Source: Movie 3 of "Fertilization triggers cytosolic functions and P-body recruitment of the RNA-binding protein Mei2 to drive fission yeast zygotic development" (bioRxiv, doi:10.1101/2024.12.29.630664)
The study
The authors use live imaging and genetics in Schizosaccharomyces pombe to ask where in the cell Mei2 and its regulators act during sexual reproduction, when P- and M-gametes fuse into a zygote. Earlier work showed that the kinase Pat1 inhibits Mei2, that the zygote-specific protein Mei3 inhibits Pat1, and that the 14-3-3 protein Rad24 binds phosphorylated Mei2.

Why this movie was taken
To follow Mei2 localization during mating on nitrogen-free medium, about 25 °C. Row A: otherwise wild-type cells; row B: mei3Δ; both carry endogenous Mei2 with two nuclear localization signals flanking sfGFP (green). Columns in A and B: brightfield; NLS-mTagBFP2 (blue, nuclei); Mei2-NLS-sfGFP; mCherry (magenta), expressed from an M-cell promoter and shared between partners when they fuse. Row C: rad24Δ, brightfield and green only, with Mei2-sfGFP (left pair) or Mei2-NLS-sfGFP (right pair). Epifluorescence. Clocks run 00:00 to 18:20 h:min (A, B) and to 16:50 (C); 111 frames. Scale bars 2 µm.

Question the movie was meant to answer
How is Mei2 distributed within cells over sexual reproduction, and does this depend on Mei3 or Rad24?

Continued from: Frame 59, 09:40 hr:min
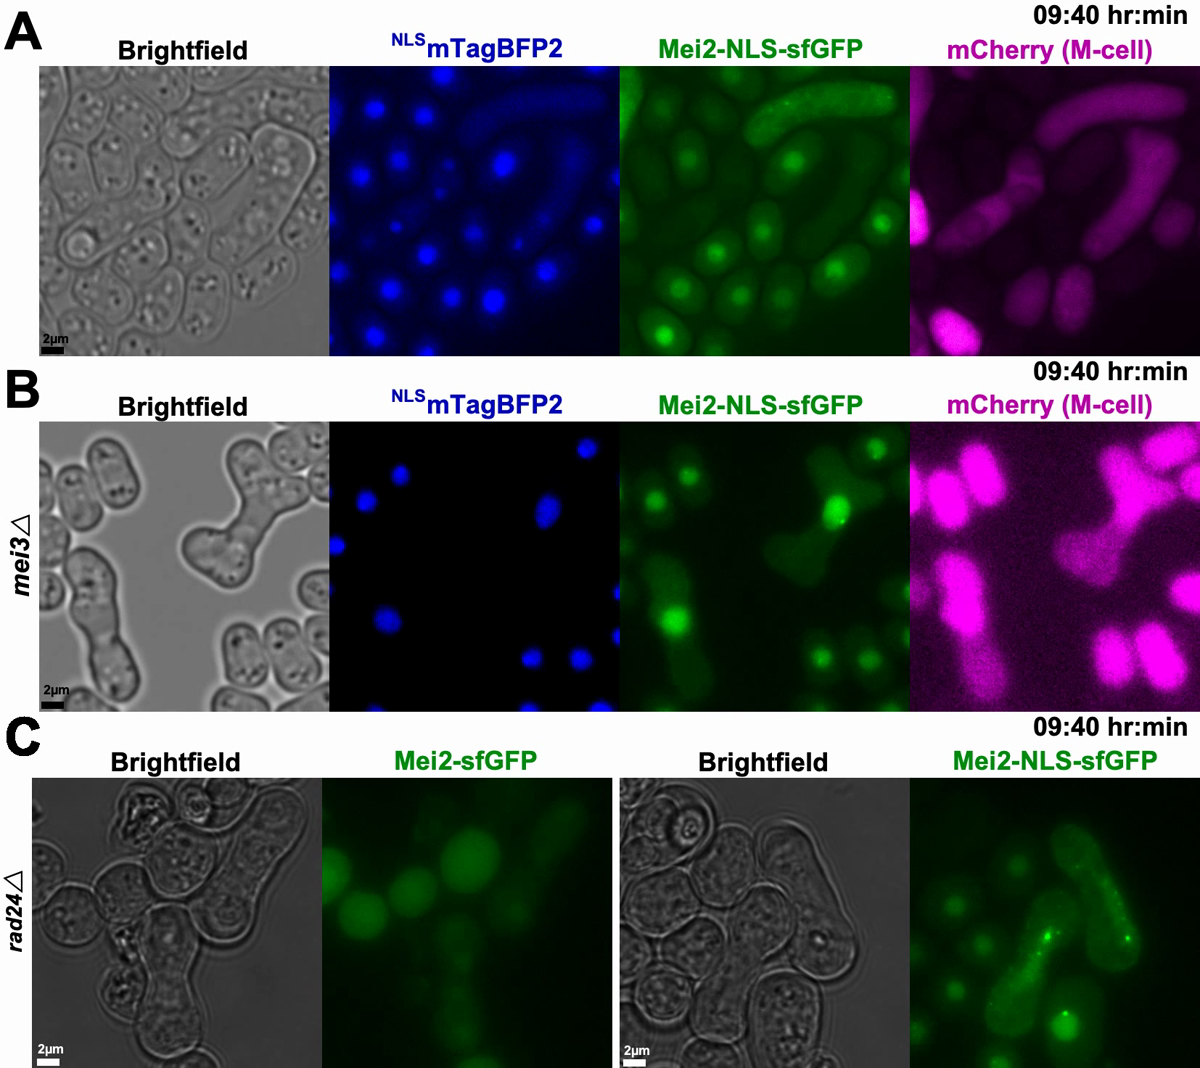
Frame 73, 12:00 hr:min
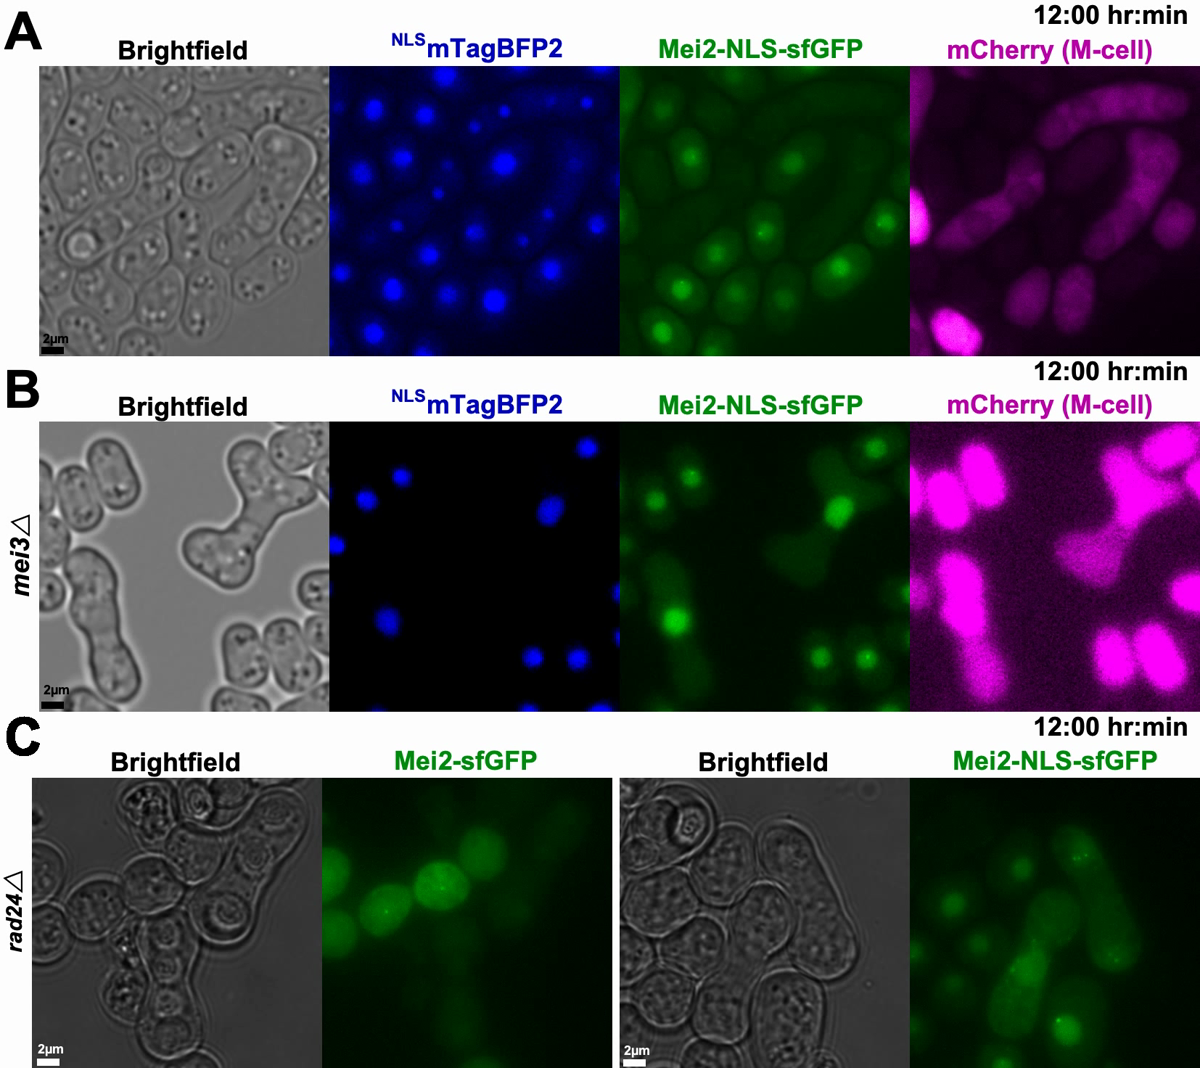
All three wild-type zygotes have now cleared Mei2 and are packaging meiotic products. The last drops from moderate to faint Mei2 between 09:40 and 10:00 and nears background by 10:20, as small NLS-mTagBFP2 nuclei appear from 09:50. By 12:00 rounded, mCherry-poor zones line up inside the two later zygotes, probably forming spores. Neighbouring gametes keep nuclear Mei2, again favouring zygote-specific degradation.

The mei3Δ zygotes stay arrested, each with one Mei2-rich nucleus.

Without Rad24, meiosis still advances. The Mei2-sfGFP zygotes form rounded, spore-like bodies, while a large unfused cell septates and divides; by 12:00 one of its daughters and another gamete have brightened and gained foci where they touch. In the first Mei2-NLS zygote, the foci swing from one end to the other and back by about 10:00, supporting horsetail movement. Mei2 then gathers in a compact central patch by 10:50 to 11:10, and foci sit at both ends by 11:40, probably after a first meiotic division. The other zygote's streak also becomes a compact patch. Streak, compact nucleus and then foci at both ends is the order the wild-type zygotes followed, so keeping some Mei2 on the nucleus is part of normal meiosis here rather than a sign of lost Rad24.

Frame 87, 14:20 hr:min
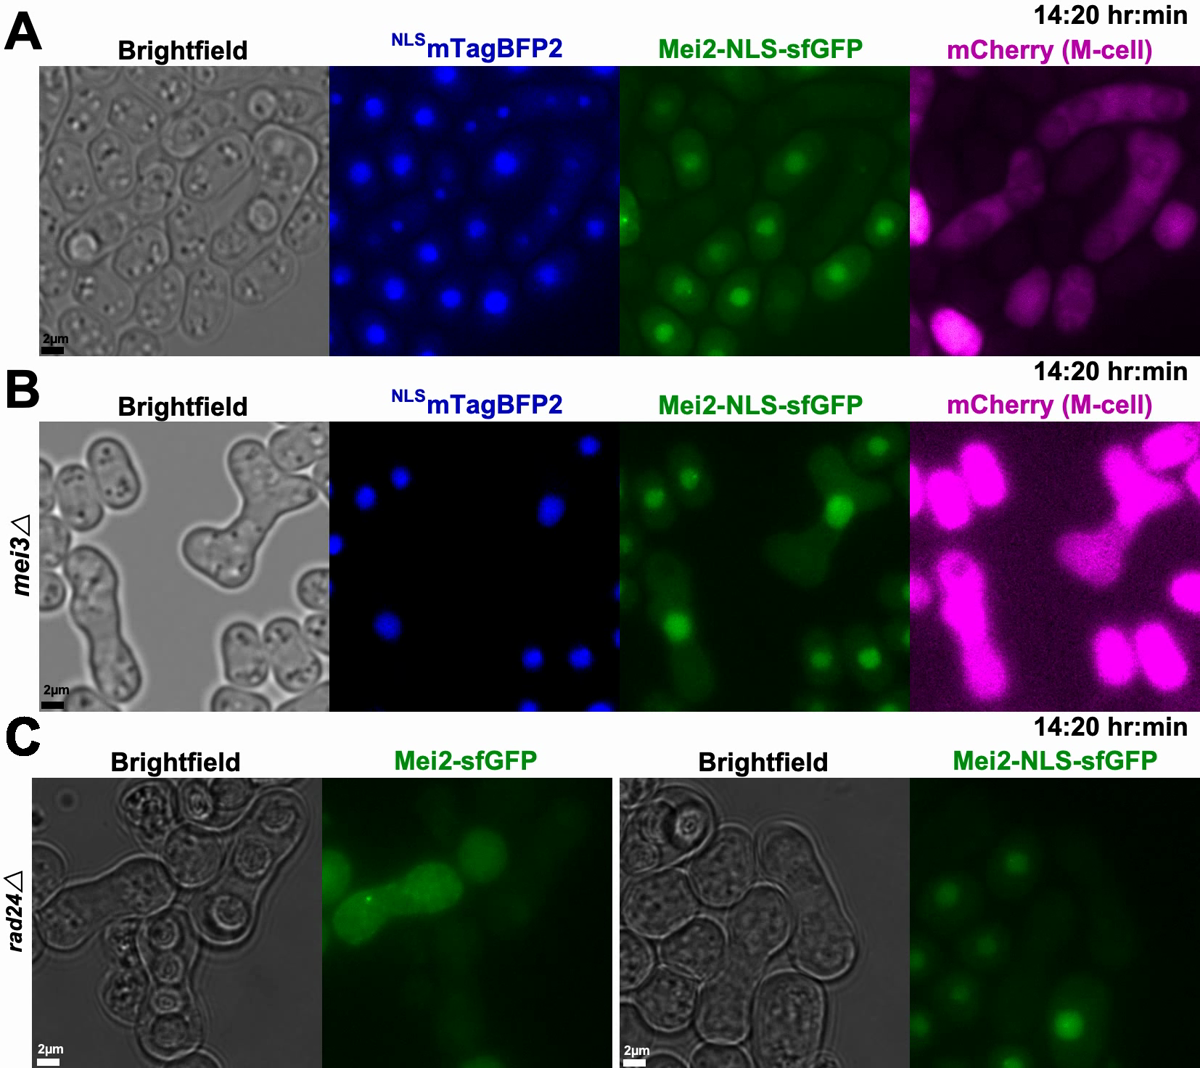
Without Rad24, zygotes still clear Mei2 on a meiotic schedule, so the residual foci do not prevent its removal. The Mei2-NLS zygote with foci at both ends holds its signal at 12:20 and is near background by 12:50. The second zygote runs about an hour behind: its central patch stretches and gives way, by 12:30 to 12:50, to clusters of foci at both ends, probably a first meiotic division, and its Mei2 fades by 14:00. Neighbouring cells dim somewhat but keep nuclear Mei2, so bleaching alone cannot explain the loss; regulated degradation is probable. Spores are not yet clear in either.

Two Mei2-sfGFP rad24Δ cells mate late, joining by about 12:40 into a peanut-shaped zygote with diffuse Mei2 and one or a few shifting foci; fusion is inferred from shape.

Wild-type zygotes stay Mei2-poor as rounded, spore-like bodies become clearer. The mei3Δ zygotes remain arrested with one Mei2-rich nucleus. Their mCherry also rises in the anucleate lobes, so exchange past the nucleus in the neck is probably slow rather than blocked, although the brighter part is now too saturated to compare.

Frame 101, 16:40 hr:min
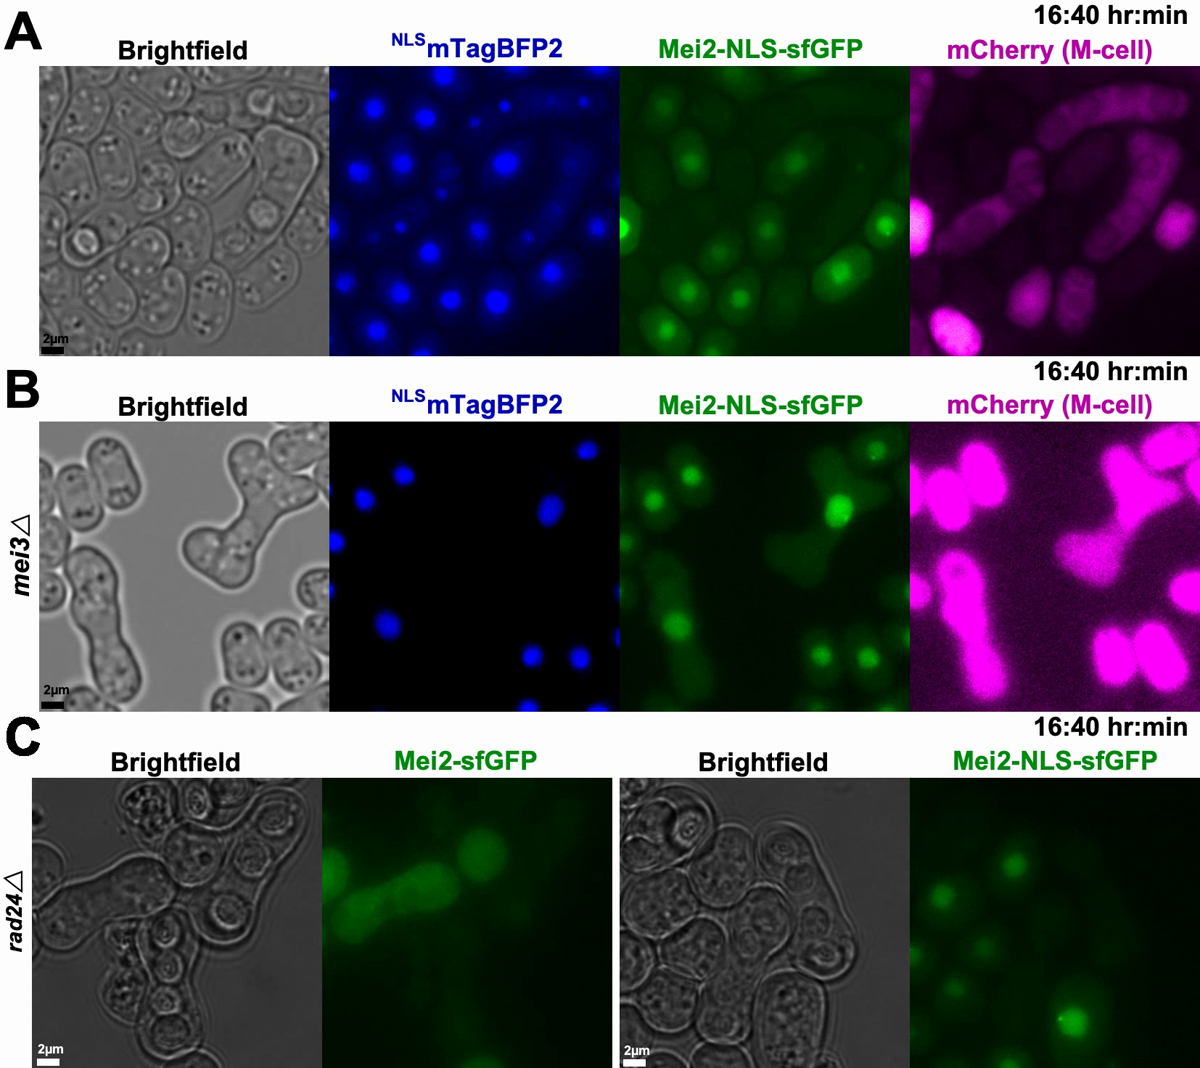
Without Rad24, zygotes can go on from meiosis to probable spore formation. The Mei2-NLS zygote that cleared Mei2 by 12:50 changes from granular cytoplasm to several rounded, walled bodies by 16:40, and similar outlines are emerging in the zygote running behind it. The late Mei2-sfGFP zygote keeps shifting foci until about 15:30 to 15:50, then loses them and dims, while the adjacent round cell stays bright. This looks like the start of the same regulated clearance, roughly three hours after fusion, though it is not yet complete.

The mei3Δ zygotes remain arrested, each with one Mei2-rich nucleus and no spores. Small Mei2 spots come and go in one of these nuclei, and also in unfused mei3Δ and wild-type nuclei. Forming a spot therefore requires neither fusion nor Mei3, and evidently does not by itself commit a cell to meiosis. The spots could mark the sme2 locus, moving in and out of focus, but no RNA marker tests this. Wild-type zygotes show no clear further change.

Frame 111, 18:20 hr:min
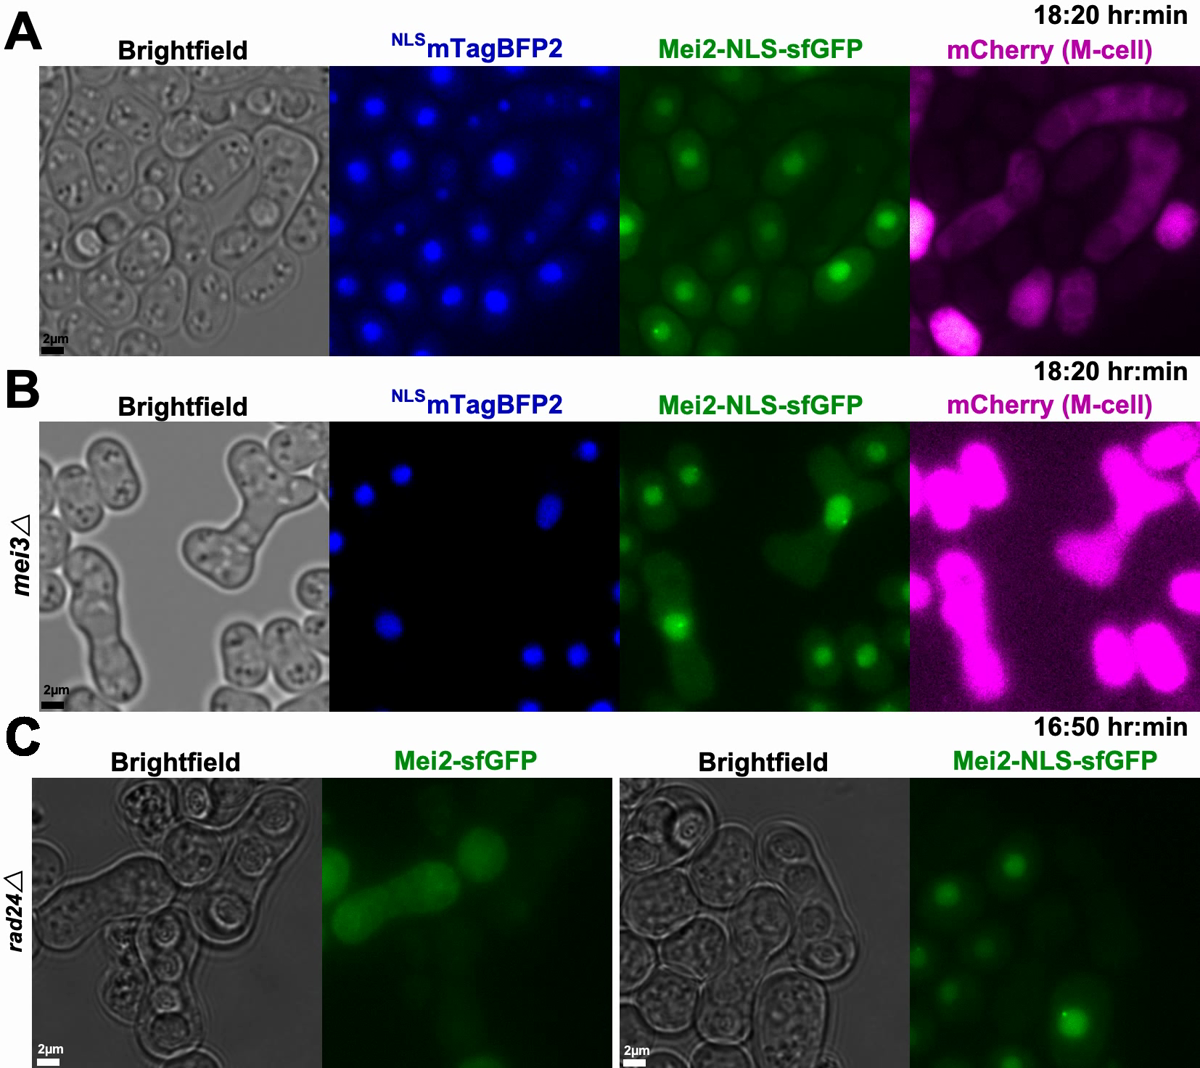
The wild-type and mei3Δ zygotes have settled into opposite end states. Wild-type zygotes remain Mei2-poor, with small NLS-mTagBFP2 nuclei and compartmented mCherry around spore-like bodies. Each mei3Δ zygote still holds Mei2 in one undivided nucleus, about 15 hours after fusion, so cells without Mei3 do not merely release Mei2 late. Pat1 probably stays active in them, keeping Mei2 both unable to drive meiosis and out of the cytoplasm.

A small Mei2 spot appears at the nuclear edge of one mei3Δ zygote by 17:50 and persists, and the other zygote shows one by 18:20, without division in either. Both nuclei have shown such spots on and off since about 05:00, and unfused wild-type nuclei since the start, so a spot is a recurrent feature of arrested and haploid nuclei and not sufficient for meiosis.

The rad24Δ recording ends at 16:50. Its late Mei2-sfGFP zygote has become smoother and has lost roughly a third of its signal relative to the round neighbour since fusion, but it is still bright about four hours after joining, so its clearance remains unproven.

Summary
Nitrogen-starved gametes store Mei2 in an inactive form, and fusion changes where it goes and how long it lasts. With the added NLSs, Mei2 starts out concentrated in gamete nuclei (00:00). In the first wild-type zygote, M-cell mCherry mixes at about 00:40 and by 01:00 Mei2 fills a grainy cytoplasm. Two more pairs fuse at about 02:10 and 04:10 and repeat this within 20 to 30 minutes. Some Mei2 stays with the moving nucleus through prophase (about 03:30) and the first division (07:20, 08:50). Each zygote clears Mei2 roughly five to six hours after fusion (about 06:10, 08:40 and 10:20), as four-product meiosis finishes and small nuclei and spore-like bodies form.

The mei3Δ pairs fuse at about 02:10 and 03:30 and complete karyogamy by 04:00. Each then keeps one undivided, Mei2-rich nucleus to 18:20. From earlier work, the likely reason is that Pat1 stays active without Mei3.

The rad24Δ zygotes hold cytoplasmic Mei2 plus foci and follow the same order. A pear-shaped one, already a probable zygote at 00:00, clears Mei2 by about 03:00; the others do so by 09:20 (Mei2-sfGFP) and 12:50 to 14:00 (Mei2-NLS). All these form probable spores. A late Mei2-sfGFP zygote is dimming but still bright at 16:50.

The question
The movie answers this clearly for Mei3 and partly for Rad24. Mei2-NLS is nuclear in gametes with or without Mei3 (00:00). At 02:50 it fills wild-type zygote cytoplasm but stays in mei3Δ nuclei, and 18:20 shows that mei3Δ zygotes are not merely late. The zygotic shift therefore requires Mei3, directly or through Pat1 and meiotic entry. It is a redistribution, not a complete exit: Mei2 remains roughly 1.5 to 2 times denser over wild-type zygotic nuclei, against 2 to 3 times in gametes. NLS-mTagBFP2 also dims after fusion, so a broader change in nuclear transport may contribute.

Rad24 is not needed for gamete nuclear enrichment, cytoplasmic Mei2 in zygotes, or clearance (02:50, 09:20, 14:20). The foci are not peculiar to rad24Δ: wild-type zygotes here and in a companion movie of Mei2-sfGFP also have them. Subtler differences are untested, because row C lacks nuclear and fusion markers.

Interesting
Zygotes remove Mei2 within tens of minutes while neighbouring gametes keep theirs. The loss coincides with NLS-mTagBFP2 spreading through the cell, as expected when the nuclear barrier briefly fails at anaphase II, an event that frees a proteasome subunit into the cytosol (PMC7712896). Degradation triggered there would limit Mei2 to one round of meiosis. I am confident of the loss and its timing, less of its mechanism. Proteasome inhibition, APC/C mutants, a spindle marker and spo5 mutants, which skip that barrier loss, would test it.

Two kinds of Mei2 focus are probably mixed here. One is nuclear: spots appear in unfused wild-type nuclei and in both arrested mei3Δ nuclei, so a spot is not sufficient for meiosis, and in zygotes they ride on moving and dividing nuclei. They may mark sme2. The other is the cytoplasmic grain of zygotes; in a companion movie, some zygotic Mei2 foci coincide with the P-body proteins Edc3 and Dcp2. I am moderately sure of the split. Imaging sme2 RNA with a nuclear-envelope and a P-body marker, and deleting sme2, would tell.

The mei3Δ zygotes raise M-promoter mCherry, as unfused M-cells do, and both grow new outgrowths, whereas wild-type zygotes do neither. They probably keep a mating programme running, as reported for mei3Δ zygotes (PMC7815208). I am moderately sure of this; refertilization was not seen. Pheromone-receptor deletion and differently marked partners would test it.

